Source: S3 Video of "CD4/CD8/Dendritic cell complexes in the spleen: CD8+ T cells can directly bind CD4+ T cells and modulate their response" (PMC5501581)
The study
The authors image the spleen of living, anaesthetised mice by two-photon microscopy to study how transferred naive CD4+ and CD8+ T cells behave and meet dendritic cells. The T cells carry transgenic receptors specific for the male (HY) antigen. Hosts are irradiated Rag2-/- female mice given GFP+ Rag2-/- bone marrow, then T cells about 3.5 days later.

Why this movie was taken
It is the no-antigen condition. The bone marrow donor was female, so the male antigen is absent. CD4+ T cells are blue (CellTrace Violet dye) and CD8+ T cells are red (DsRed); the caption does not mention the GFP+ cells. One panel shows the red pulp 24 h after T cell transfer, as a z-stack collapsed into one plane. Trajectories of motile T cells are drawn as pale lines; the small squares appear to be tracking marks. The printed clock runs from 0 to 26 min over 27 frames, about 1 min apart. Scale bar 20 µm.

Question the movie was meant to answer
How do individual CD4+ and CD8+ T cells move, or not move, in the spleen when their antigen is absent?

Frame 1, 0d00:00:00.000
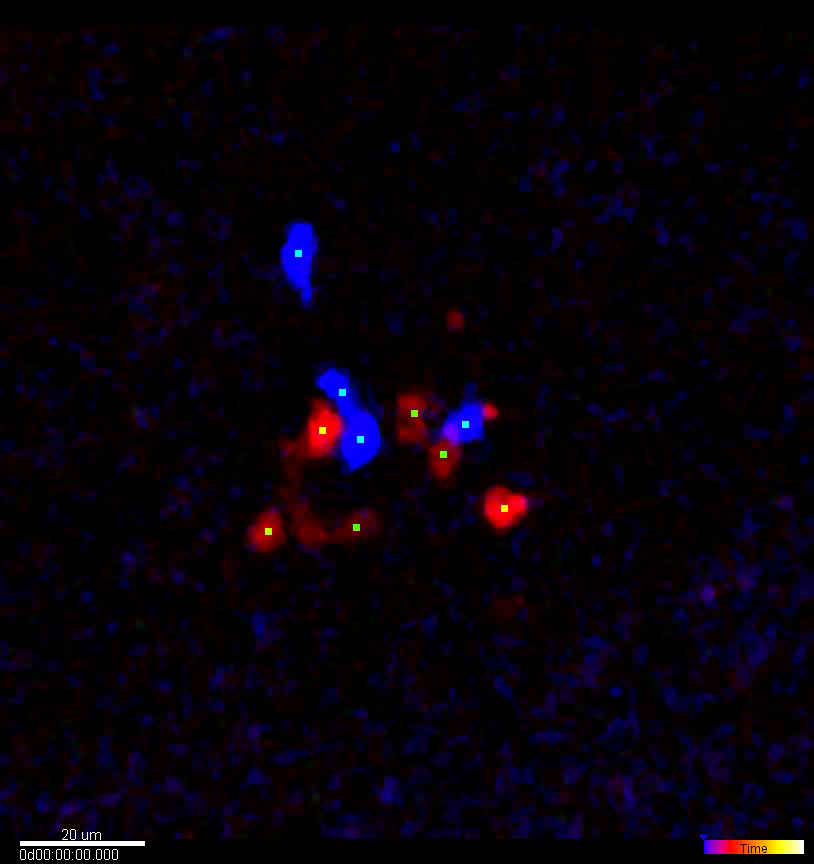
Transferred CD4+ and CD8+ T cells occupy the splenic red pulp, a blood-filtering meshwork of sinuses, cords and macrophages. T cells are released there from the blood. In a normal spleen most red-pulp T cells are rounded and almost stationary, while those that latch onto perivascular stroma crawl toward the white pulp, entering it with the help of CCR7 (PMC7237890). In lymph nodes, naive T cells touch dendritic cells briefly, and recognition of peptide–MHC through the T cell receptor can arrest them (PMC6682365). These HY-specific cells are in a female host with female marrow, so the movie tests how they behave without that stop signal. The host was also lymphocyte-deficient and irradiated, so its tissue and cytokine environment are not those of a normal spleen.

Four CellTrace Violet-labelled CD4+ cells and six DsRed+ CD8+ cells carry tracking marks, most of them gathered within about 45 µm. One outlying CD4+ cell is polarised, about 13 µm long with a narrow tail that is probably a uropod, whereas a bright CD8+ cell is compact. Some CD4+ and CD8+ cells appear to touch, but the collapsed stack could overlay cells at different depths. The dim DsRed signal may come from deeper or weakly expressing cells, or from fragments. No GFP signal is discernible, so dendritic cells are either absent here or not displayed, and crowding alone cannot show antigen-driven clustering. Motility cannot yet be judged.

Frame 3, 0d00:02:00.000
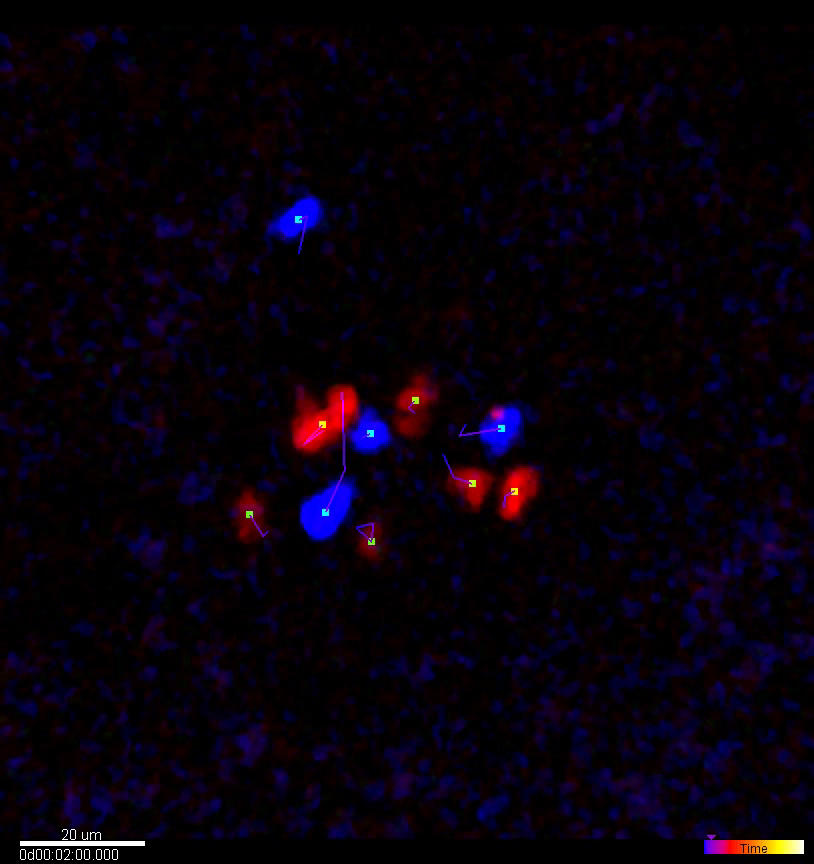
The T cells of both lineages crawl through the red pulp rather than arresting, each reshaping and turning on its own. Their paths diverge by far more than the roughly 1 µm that two small DsRed+ fragments in the tissue shift, so tissue drift explains little of it, and steps of a few micrometres per minute are far too slow for free carriage in blood. The farthest-moving central CD4+ cell travels as a teardrop, its tail trailing. Its track gives about 20 µm in two minutes, but two CD4+ cells overlapped midway; if their identities were swapped, the distance is nearer 13 µm.

The outlying CD4+ cell first advances about 6 µm away from its narrow tail, supporting the uropod reading, then pauses and reorients. One dim CD8+ cell moves about 6–7 µm. The bright central DsRed+ signal grows to about 13 µm long and probably now holds two overlapping cells, so the back-and-forth track on it cannot be assigned to one CD8+ cell. The once-compact CD8+ cell elongates.

Probably, actin pushes the front while myosin contracts the rear, as in other crawling T cells. Separation of the overlapping CD4+ cells argues against a stable cluster there.

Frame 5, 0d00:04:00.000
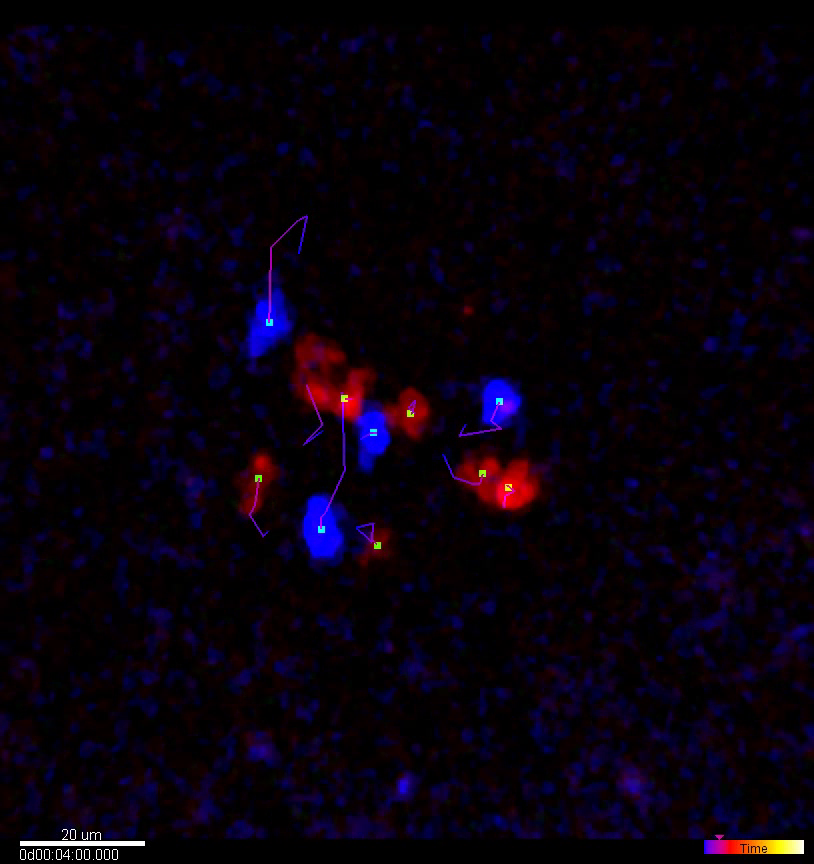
T cell motility is intermittent: individual cells switch between sprinting and dwelling, with no antigen needed for either. The outlying CD4+ cell speeds up as its neighbours slow, covering about 17 µm in two minutes. Midway it is pinched into two lobes, then continues as one body, probably having squeezed through a narrow gap in the meshwork. A second overlapping cell is less likely, since none is left behind. The tracking mark sat on the rear lobe, so the last 12 µm step partly reflects the cell body reuniting.

The previously fastest central CD4+ cell now gains only about 3 µm, while a dim CD8+ cell elongates and travels roughly 6 µm. Two CD8+ cells that barely move come to abut, at least in projection; without antigen, this looks like chance proximity or shared confinement.

The bright central DsRed+ signal resolves into two CD8+ cells by 3 min, then overlaps again, so the central CD8+ cells are also on the move.

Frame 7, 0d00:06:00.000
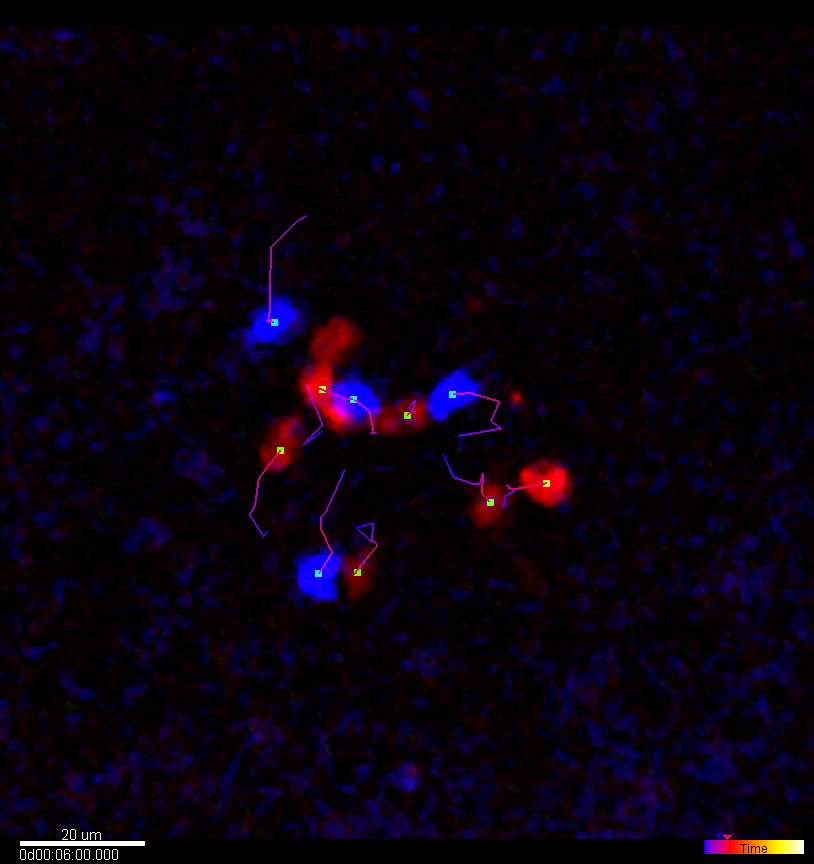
The T cells keep trading places between resting and crawling, which suggests that each cell sets its own stop-and-go rhythm. The outlying CD4+ cell stalls after its sprint, shifting under 1 µm yet still turning its body and tail, so it has paused without freezing. The lower CD4+ cell, slow before, resumes with about 8 µm of path, and the CD4+ cell nearest the CD8+ pair elongates and crawls roughly 8 µm toward the cluster.

The two abutting CD8+ cells separate, their marks going from about 5 to 9 µm apart, mostly in the last minute. This supports chance proximity over stable adhesion. The lower CD4+ cell and a dim CD8+ cell converge until they overlap in projection. In the next minute the CD4+ cell crawls on by about 4 µm while the CD8+ cell shifts under 1 µm, so they do not travel as a pair, though both may have used one channel in the meshwork. Another CD4+ cell moves about 6 µm to overlap the bright central DsRed+ signal, which stretches to nearly 18 µm beside it and is probably more than one CD8+ cell. A dim CD8+ cell stretches almost in place, so low displacement does not mean inactivity.

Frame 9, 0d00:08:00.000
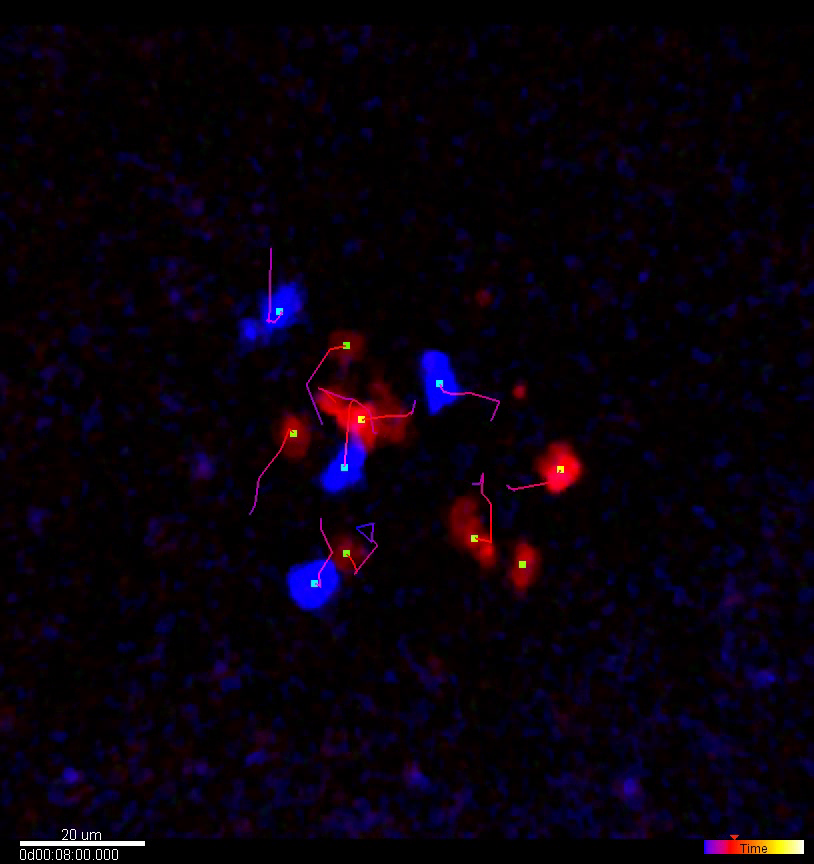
Brief encounters between CD4+ and CD8+ cells dissolve again, as expected if no antigen holds them. The central CD4+ cell overlaps the bright CD8+ cell for about a minute, then covers roughly 10 µm in the next and emerges elongated on another side, having either brushed past it or crossed at another depth. The two CD8+ cells that had abutted are now about 17 µm apart, as one crawls 6 µm in a minute and then stretches.

Some cells turn rather than travel. The outlying CD4+ cell shifts about 2 µm, no more than the small DsRed+ fragments nearby, so it is still dwelling while it extends a lobe to one side. The lower CD4+ cell elongates, then rounds up, while its CD8+ neighbour reverses, which weakens the shared-channel idea.

Another CD8+ cell brightens near the dispersing pair, probably entering the imaged depth. A dim CD8+ cell pulls away from the bright central one, so the two overlapped only in passing.

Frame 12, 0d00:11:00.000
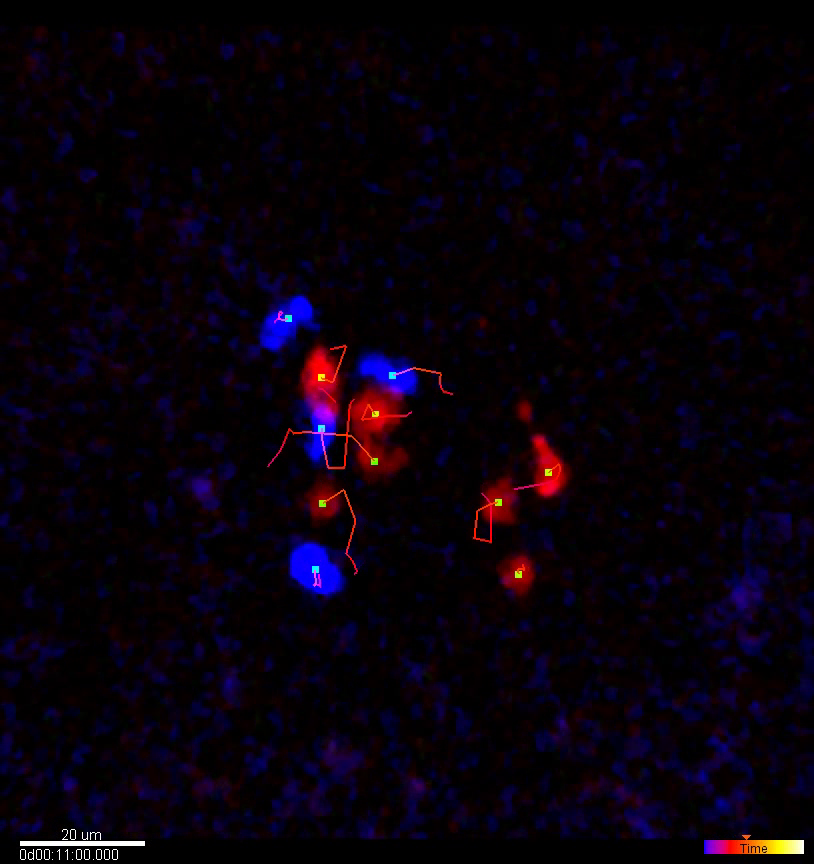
The T cells stay motile yet keep to the same small region, so local shuffling is separating old neighbours while creating new ones. The lower dim CD8+ cell travels about 15 µm and leaves the lower CD4+ cell, which shifts only about 2 µm. Another dim CD8+ cell is tracked for a similar distance across the central group, mostly in the last two minutes, though overlap makes its identity uncertain.

The upper right CD4+ cell elongates as it moves inward, and the central CD4+ cell turns back to overlap a bright CD8+ cell. With antigen absent, such overlaps need no T cell receptor recognition; a cord or a local adhesive or chemokine cue may retain the cells.

The once-abutting CD8+ cells come back to about 9 µm apart as one retraces its path and the other tapers. The outlying CD4+ cell still dwells while reshaping.

The upper CD8+ track jumps from dim to bright after a missing mark, so it may have switched to a cell emerging from the central overlap.

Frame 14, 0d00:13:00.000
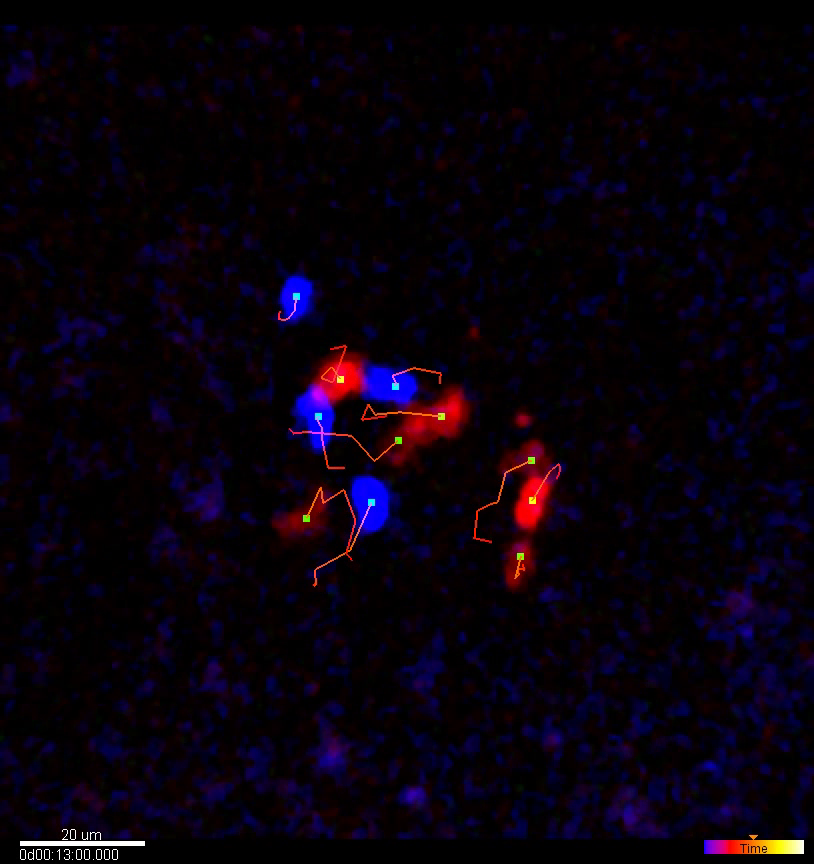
The stop-and-go programme reverses roles again: the lower CD4+ cell, idle for several minutes, now sprints about 15 µm in two minutes, stretching first and then shortening as it arrives. It passes close to the path a dim CD8+ cell took earlier, while that CD8+ cell turns back past it. This partly revives the shared-channel idea, though a common soluble cue could do the same.

The central CD4+ cell barely travels and overlaps the bright CD8+ cell throughout, longer than its earlier one-minute pass. Because the CD8+ cell keeps turning beside it, any contact is loose, and without antigen it more likely reflects crowding than recognition.

The tapered CD8+ cell moves about 5 µm away from its narrow end, supporting a trailing uropod there, while its dim neighbour slips past it. The lowest CD8+ cell, nearly stationary until now, elongates and advances about 4 µm in the last minute. Two central CD8+ tracks now lie along one stretched DsRed+ profile, so they may mark a single cell.

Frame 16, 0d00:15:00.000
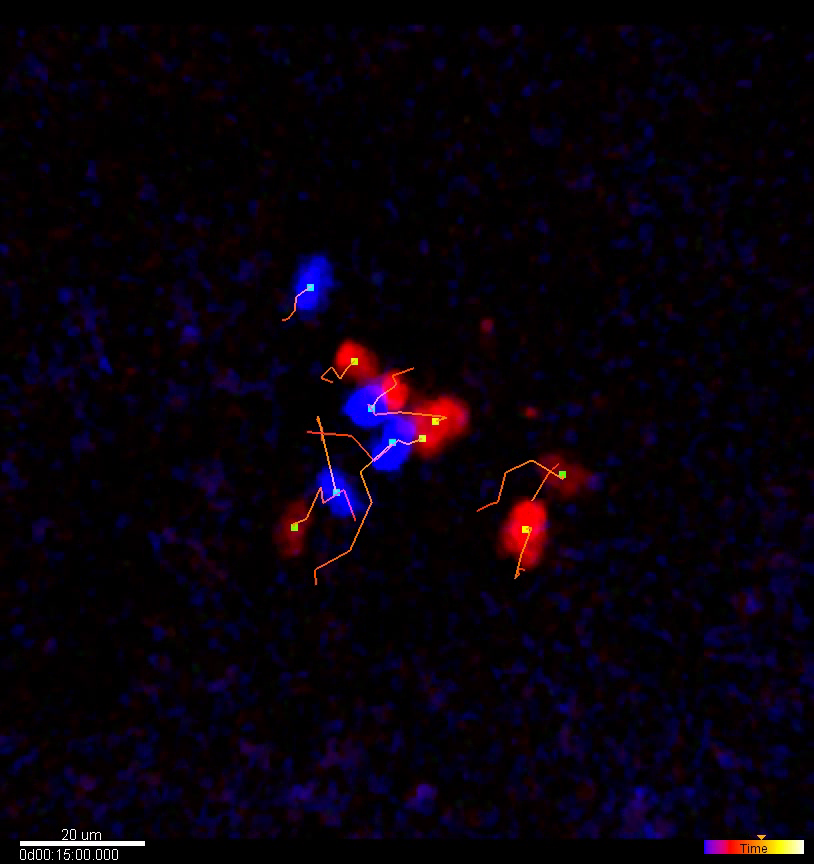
The central group regroups with different neighbours, because the CD4+ cells stay motile and release one contact before making another. The lower CD4+ cell sustains its run for about 12 µm more, reaching the central CD8+ cells. The central CD4+ cell stretches, leaves the bright CD8+ cell and crawls about 12 µm the opposite way. This ends their overlap of about two to three minutes, supporting loose crowding over recognition; in lymph nodes, contacts of CD4+ T cells not specific for the antigen with dendritic cells were also shorter than 5 min (PMC6682365). The two CD4+ cells overlap as they pass, so their tracks could have swapped, but both positions were vacated.

The stretched central DsRed+ profile shortens, bringing its two marks within about 3 µm: either one cell retracting its rear or two cells drawing together. An unmarked DsRed+ patch appears beside the inward-moving upper right CD4+ cell, probably from another depth.

The bright CD8+ cell on the far side shifts toward the formerly separate lowest one until they merge in projection. The lowest cell's track now ends on this merged signal, so its apparent advance is unreliable.

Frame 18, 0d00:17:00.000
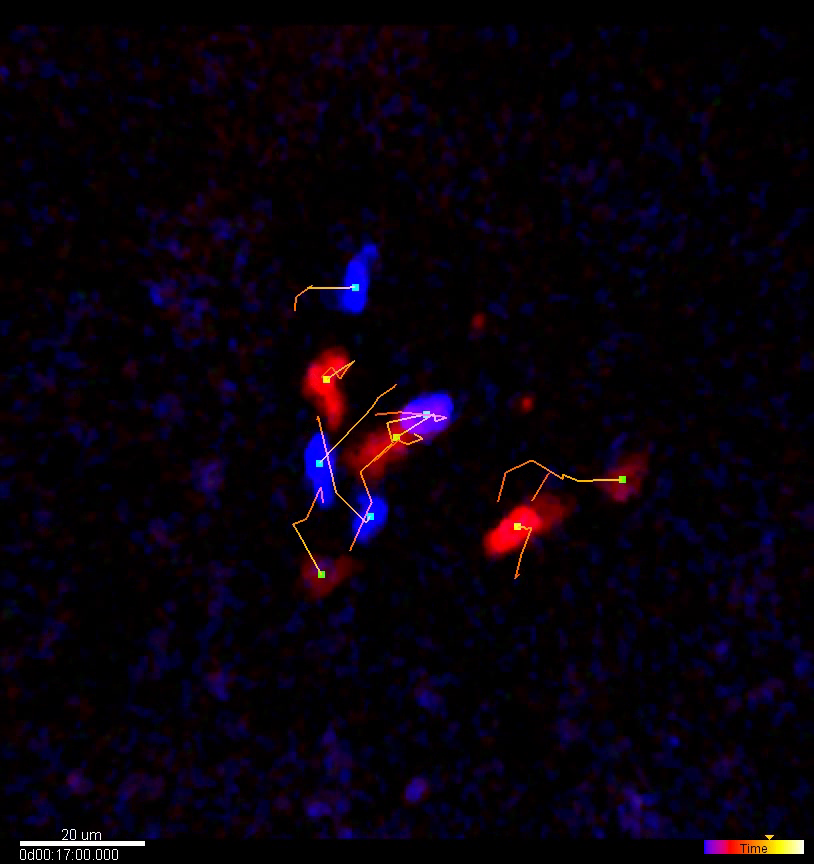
The T cells disperse the crowded centre, with CD4+ and CD8+ cells leaving in different directions, as expected of autonomous crawling without antigen. One of the two adjoining central CD4+ cells ends about 12 µm away and elongated, while the other ends over the central DsRed+ signal. They merge midway, so which went where is uncertain. The CD4+ cell that had earlier left the bright CD8+ cell moves about 7 µm, then nearly stops.

The outlying CD4+ cell ends its long dwell by bending into an arch, then gathers its body at the far lobe with a narrow process extended to one side. It has probably threaded another gap or obstacle. Its 7–8 µm tracked step partly reflects the body reuniting, as before. Whether the process is a trailing uropod or a new front cannot yet be told.

Two dim CD8+ cells each speed up to about 7 µm in the last minute. The central DsRed+ signal dims where it was brightest and extends away from the overlapping CD4+ cell, making two overlapping CD8+ cells more plausible than one retracting cell. Another dim profile beside the far-side bright CD8+ cell may be its merged neighbour re-emerging.

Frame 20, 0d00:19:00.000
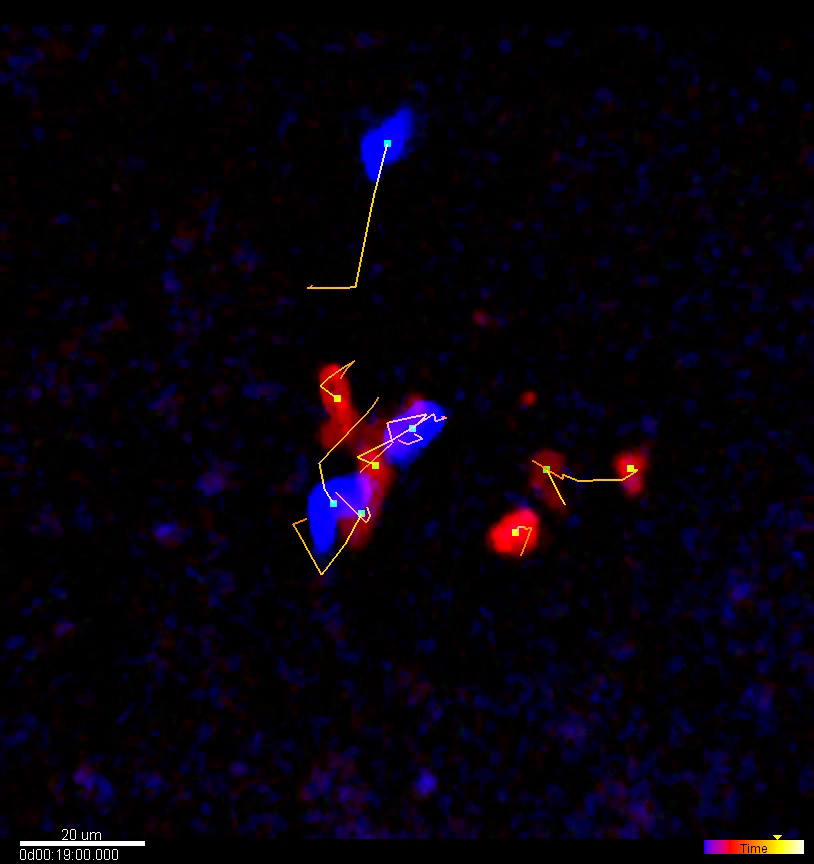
The CD4+ cells show how widely speed can vary without antigen. The outlying cell moves about 23 µm in two minutes, its longest run yet, while the CD4+ cell over the central DsRed+ signal shifts only about 3 µm. The runner leaves toward its narrow process, so that process was probably a leading protrusion, unless the cell reversed. Midway it again narrows between two lobes and then rejoins, so it probably pulls its bulk through another tight gap.

The other two CD4+ cells crawl together into one arched profile, and a dim CD8+ cell turns back about 12 µm to overlap them. The centre therefore re-forms as fast as it disperses, fitting local retention with shifting contacts.

At the far side, a dim CD8+ cell separates from the bright one by about 11 µm while the bright cell rounds up almost in place, consistent with the merged neighbour re-emerging. Centrally, only weak DsRed+ signal remains beside the slow CD4+ cell as most of it moves off toward the other CD4+ cells, favouring two CD8+ cells and a loose contact.

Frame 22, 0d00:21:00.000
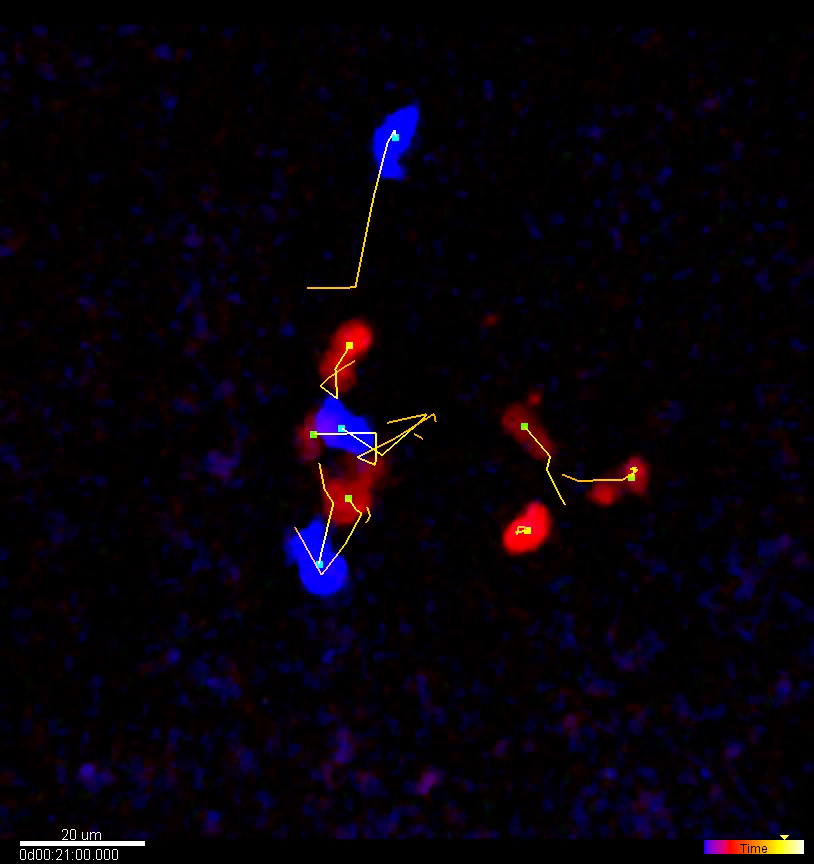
The CD4+ cells swap roles again: the outlying runner slows sharply, while the slow central CD4+ cell becomes mobile. Slowing after a sprint is therefore recurring, at least for the runner, and needs no antigen. It shifts about 2 µm and then about 1 µm, hardly more than the small DsRed+ fragments in the tissue, while a notch forms in its rear. The central cell crawls away from the weak DsRed+ signal it had overlapped along roughly 14 µm of path, so this contact was not a lasting arrest.

A dim CD8+ signal is tracked about 10 µm in the last minute to the far side of that CD4+ cell. They may be travelling together, but overlap leaves the CD8+ cell's identity uncertain. The arched CD4+ profile first shifts about 9 µm away from the centre, then broadens into two lobes almost in place, either two adjoining cells or one reshaping.

Two other CD8+ cells advance about 8 µm in different directions, one lengthening, whereas the far-side bright cell moves only about 2 µm.

